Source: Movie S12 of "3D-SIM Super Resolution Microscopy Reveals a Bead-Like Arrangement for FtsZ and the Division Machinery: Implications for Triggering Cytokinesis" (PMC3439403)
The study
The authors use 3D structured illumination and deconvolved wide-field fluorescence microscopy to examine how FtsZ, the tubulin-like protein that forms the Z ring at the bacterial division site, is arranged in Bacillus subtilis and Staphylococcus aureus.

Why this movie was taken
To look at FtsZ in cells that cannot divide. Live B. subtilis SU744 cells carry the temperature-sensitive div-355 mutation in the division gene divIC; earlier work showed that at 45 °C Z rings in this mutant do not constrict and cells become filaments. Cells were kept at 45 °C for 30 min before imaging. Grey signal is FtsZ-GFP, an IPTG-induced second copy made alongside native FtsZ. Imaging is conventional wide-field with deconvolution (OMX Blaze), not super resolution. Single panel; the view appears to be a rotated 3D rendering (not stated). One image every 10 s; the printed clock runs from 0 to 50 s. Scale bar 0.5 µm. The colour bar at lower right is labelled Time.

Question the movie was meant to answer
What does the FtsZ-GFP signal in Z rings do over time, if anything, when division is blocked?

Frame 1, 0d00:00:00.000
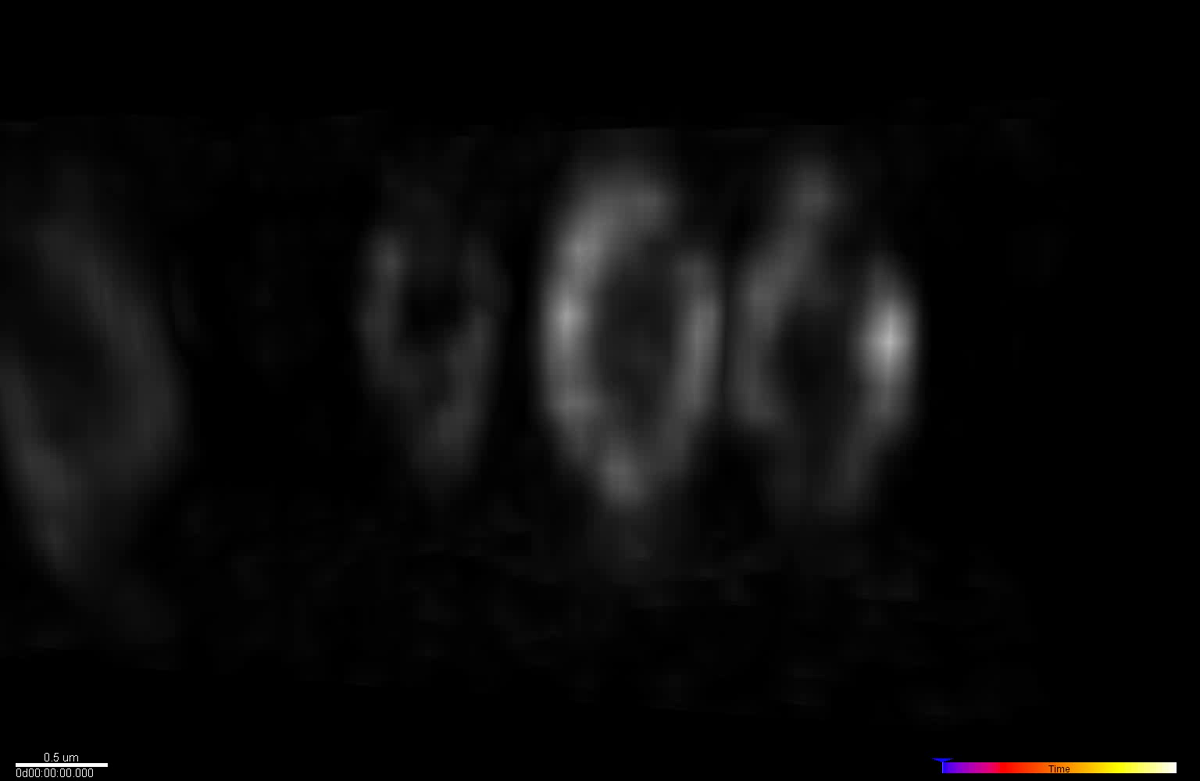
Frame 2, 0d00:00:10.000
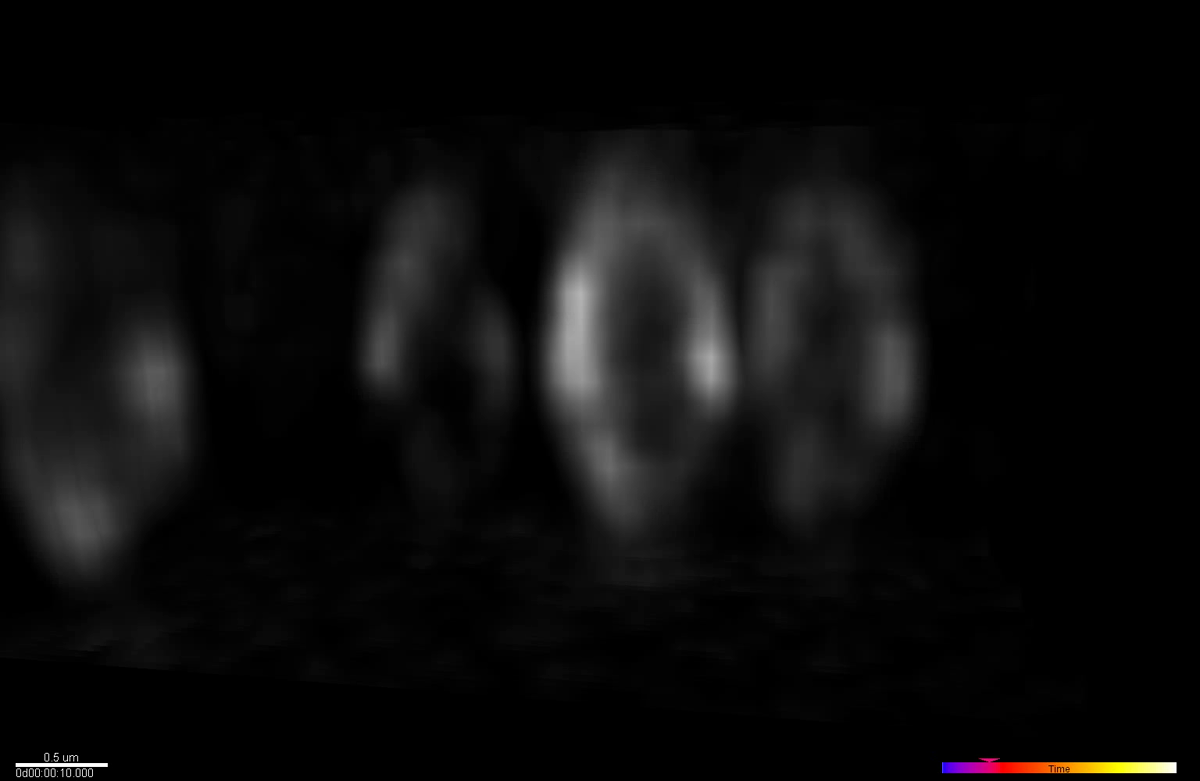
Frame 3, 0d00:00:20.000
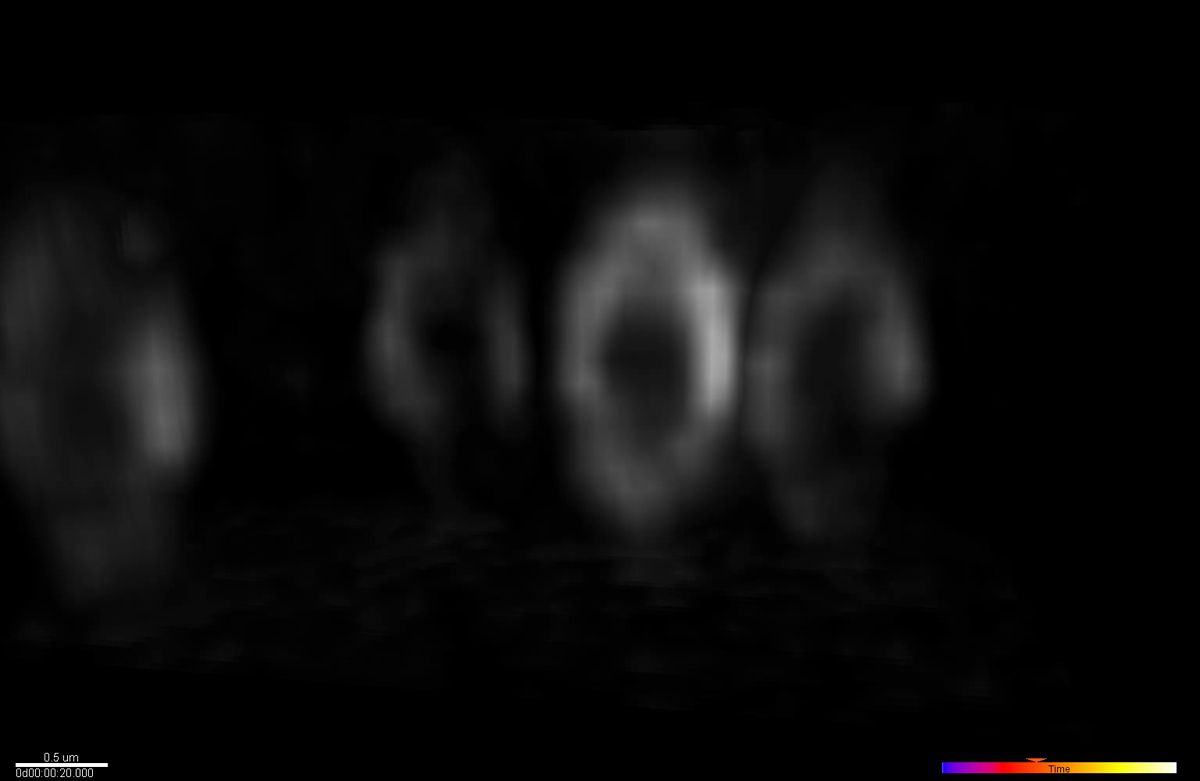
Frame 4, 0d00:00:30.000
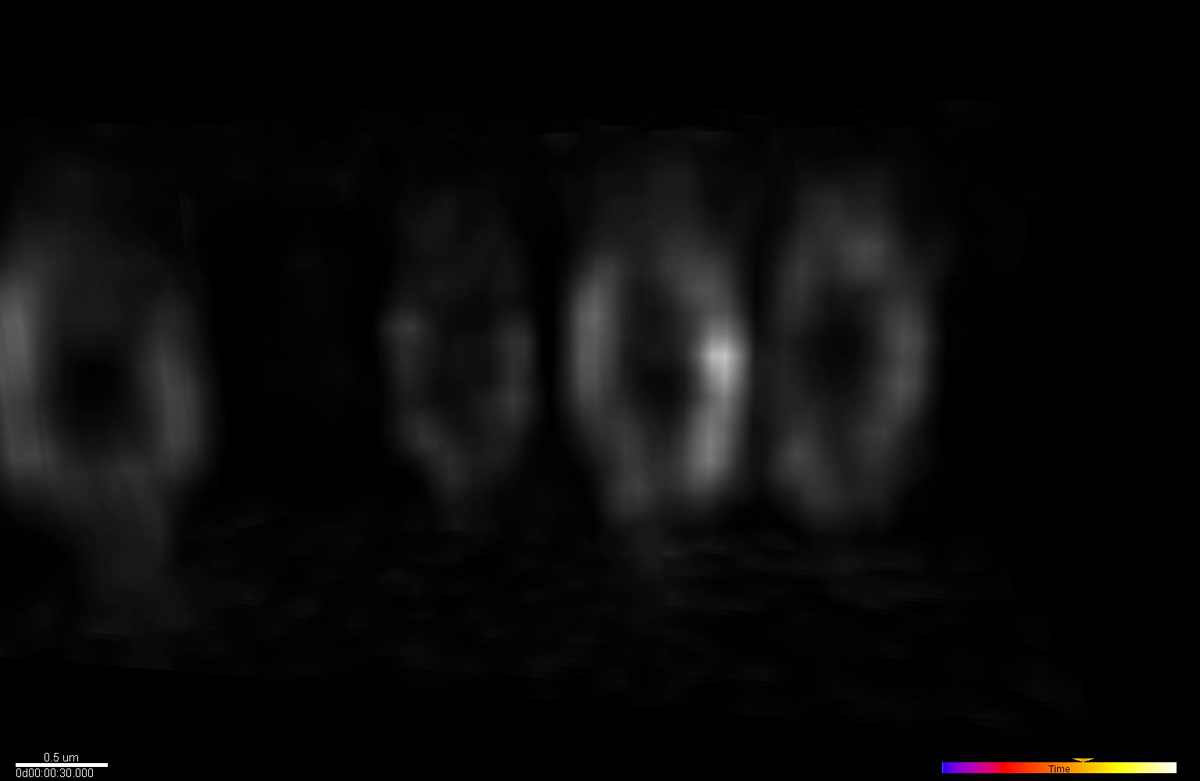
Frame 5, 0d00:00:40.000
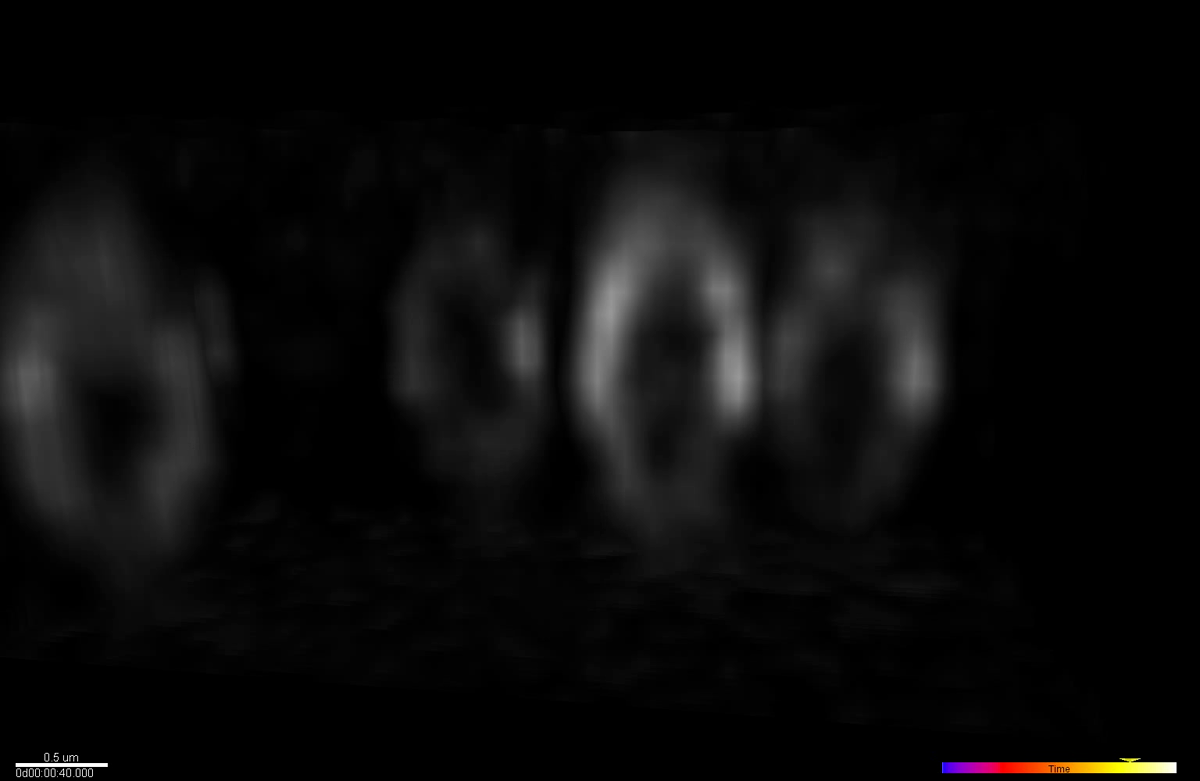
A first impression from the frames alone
FtsZ redistributes around open, non-narrowing Z rings within every 10 s interval. Seen: dense stretches and weak arcs change place in every frame while outer outlines keep about the same size. The strongest ring is densest on the flank facing the small ring at 0 s, dense on both flanks at 10 s, densest on the opposite flank at 20 and 30 s, on both flanks at 40 s, and back on the first flank as a compact focus at 50 s. Inference: FtsZ remodelling does not need active constriction, so it is probably intrinsic to FtsZ polymer turnover and not a result of septal growth. Established: FtsZ exchanges within seconds and treadmills in other work. Limit: 50 s is too short to show the division block itself, and tilt, focus change or deconvolution noise could add to the changes.

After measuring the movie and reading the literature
Blocked division rings keep reshuffling their FtsZ
In four bacterial division rings that cannot close, the bright and dim stretches of the protein FtsZ change place over 50 seconds while ring size shows no steady change, which is what the source paper itself reports from this movie, although no fixed-cell control shows how much of it is image noise.

The Z ring is the scaffold on which bacteria build the wall between daughter cells. The question is whether its FtsZ keeps rearranging when the ring cannot close. The decisive control, a fixed-cell time series, is missing from this set, so the share of image noise is unknown.

What is seen: 4 of 4 rings in the blocked cells change their angular pattern by more than mis-centring would give (SD 0.23-0.31 against at most 0.12). The bright flank switches sides in 3 of 4. In the strongest ring the asymmetry runs -0.13, -0.17, +0.26, +0.20, -0.04, -0.22 over 0-50 s, close to the reader's account. Changes in different rings are unrelated (mean correlation -0.02), which argues against a shared tilt or focus shift; a common drift of 0.2-0.27 µm was corrected. Three measurable rings show no steady narrowing, although their flank spacing scatters by up to about 0.2 µm, so 'same size' holds only within that. There is no saturation or net bleaching.

What speaks against it: the fusion is dim, dimmer rings tend to fluctuate more (not significant), and simulated static rings at low photon counts fluctuate as much. Frames 10 s apart are slightly more alike than later ones across 18 pooled rings (p = 0.003), but not significantly in this movie alone (3 of 4 rings, p = 0.375). The rings are about twice as tall as wide on screen, so part of the top and bottom weakness is optical.

The same behaviour appears in dividing parent cells at 37 and 45 °C (S10 and S11, 14 of 14 rings) and by eye in S4 and S13.

I favour real FtsZ turnover, undersampled at 10 s, with noise on top (about 75%). That it does not need active constriction rests on the paper's counts of constricting rings, about 36% falling to about 2%. That it is intrinsic to FtsZ is untested here; no GTPase mutant or inhibitor was used.

The source paper states this finding in its text and Figure 6B. Later work is stronger: in vertically held B. subtilis, FtsZ dynamics continued under penicillin G and stopped within seconds of PC190723, and in S. aureus, blocking wall synthesis left treadmilling speed unchanged. Nothing biological is left as new, so it scores low.

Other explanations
(1) Shot and deconvolution noise on a dim second-copy fusion accounts for most of the change: about 20%. For: the fusion is scarce and bleaches; dimmer rings tend to fluctuate more in all three movies (rho -0.80, -0.50, -0.32; none significant); simulated static rings at low photon counts with 150 iterations reach SD 0.2-0.4; memory is not significant in S12; S12 lag correlations do not fall steadily (0.46, 0.28, 0.36, 0.56, 0.39). Against: pooled memory; most static simulations keep a higher adjacent-frame correlation than the measured 0.46, but one gives 0.35, and PSF and photon numbers are my guesses. (2) Shared tilt, focus or drift: under 5% as main cause. Drift is real but ring changes are uncorrelated and exceed the mis-centring control in 4 of 4 rings. (3) Independent passive rotation of cells: under 5%, not well tested by me; the fits that gave inconsistent angles were poorly segmented. The paper argues, for its S. aureus rings, that images are not superimposable by rotation. (4) Residual septal growth: unlikely; the paper counts about 2% constricting rings in the block against about 36% at permissive temperature. The movie alone cannot exclude it.

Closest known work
Nearest: PMC3439403 (opened, source): same movie, same observation and conclusion, without quantification of S12. PMC8079713 (opened): B. subtilis FtsZ-GFP in vertical cells at 1 frame/s; dynamics continue under penicillin G, stop with PC190723; same conclusion with better data, using a drug rather than a divIC mutation. PMC10994846 (opened): S. aureus; blocking wall synthesis slows or halts constriction with treadmilling speed unchanged; different species. PMC10994842 (opened): B. subtilis PBP2B motion is driven by wall synthesis and asynchronous with FtsZ treadmilling. PMC5979038 (abstract only): reconstituted FtsZ rings are dynamic without FtsA; in vitro. Left as new: nothing biological, only the numbers measured here.

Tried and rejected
Automatic ellipse fitting and silhouette segmentation jumped to neighbouring rings or single arcs; replaced by drift-corrected fixed ellipses. Treadmilling direction: no consistent angle, and sampling is too coarse. Memory as a noise test: weak pooled effect, not significant in S12 alone. First simulation under-converged; the second is illustrative and does not settle the noise question. The mis-centring control tests measurement error only, not image noise.

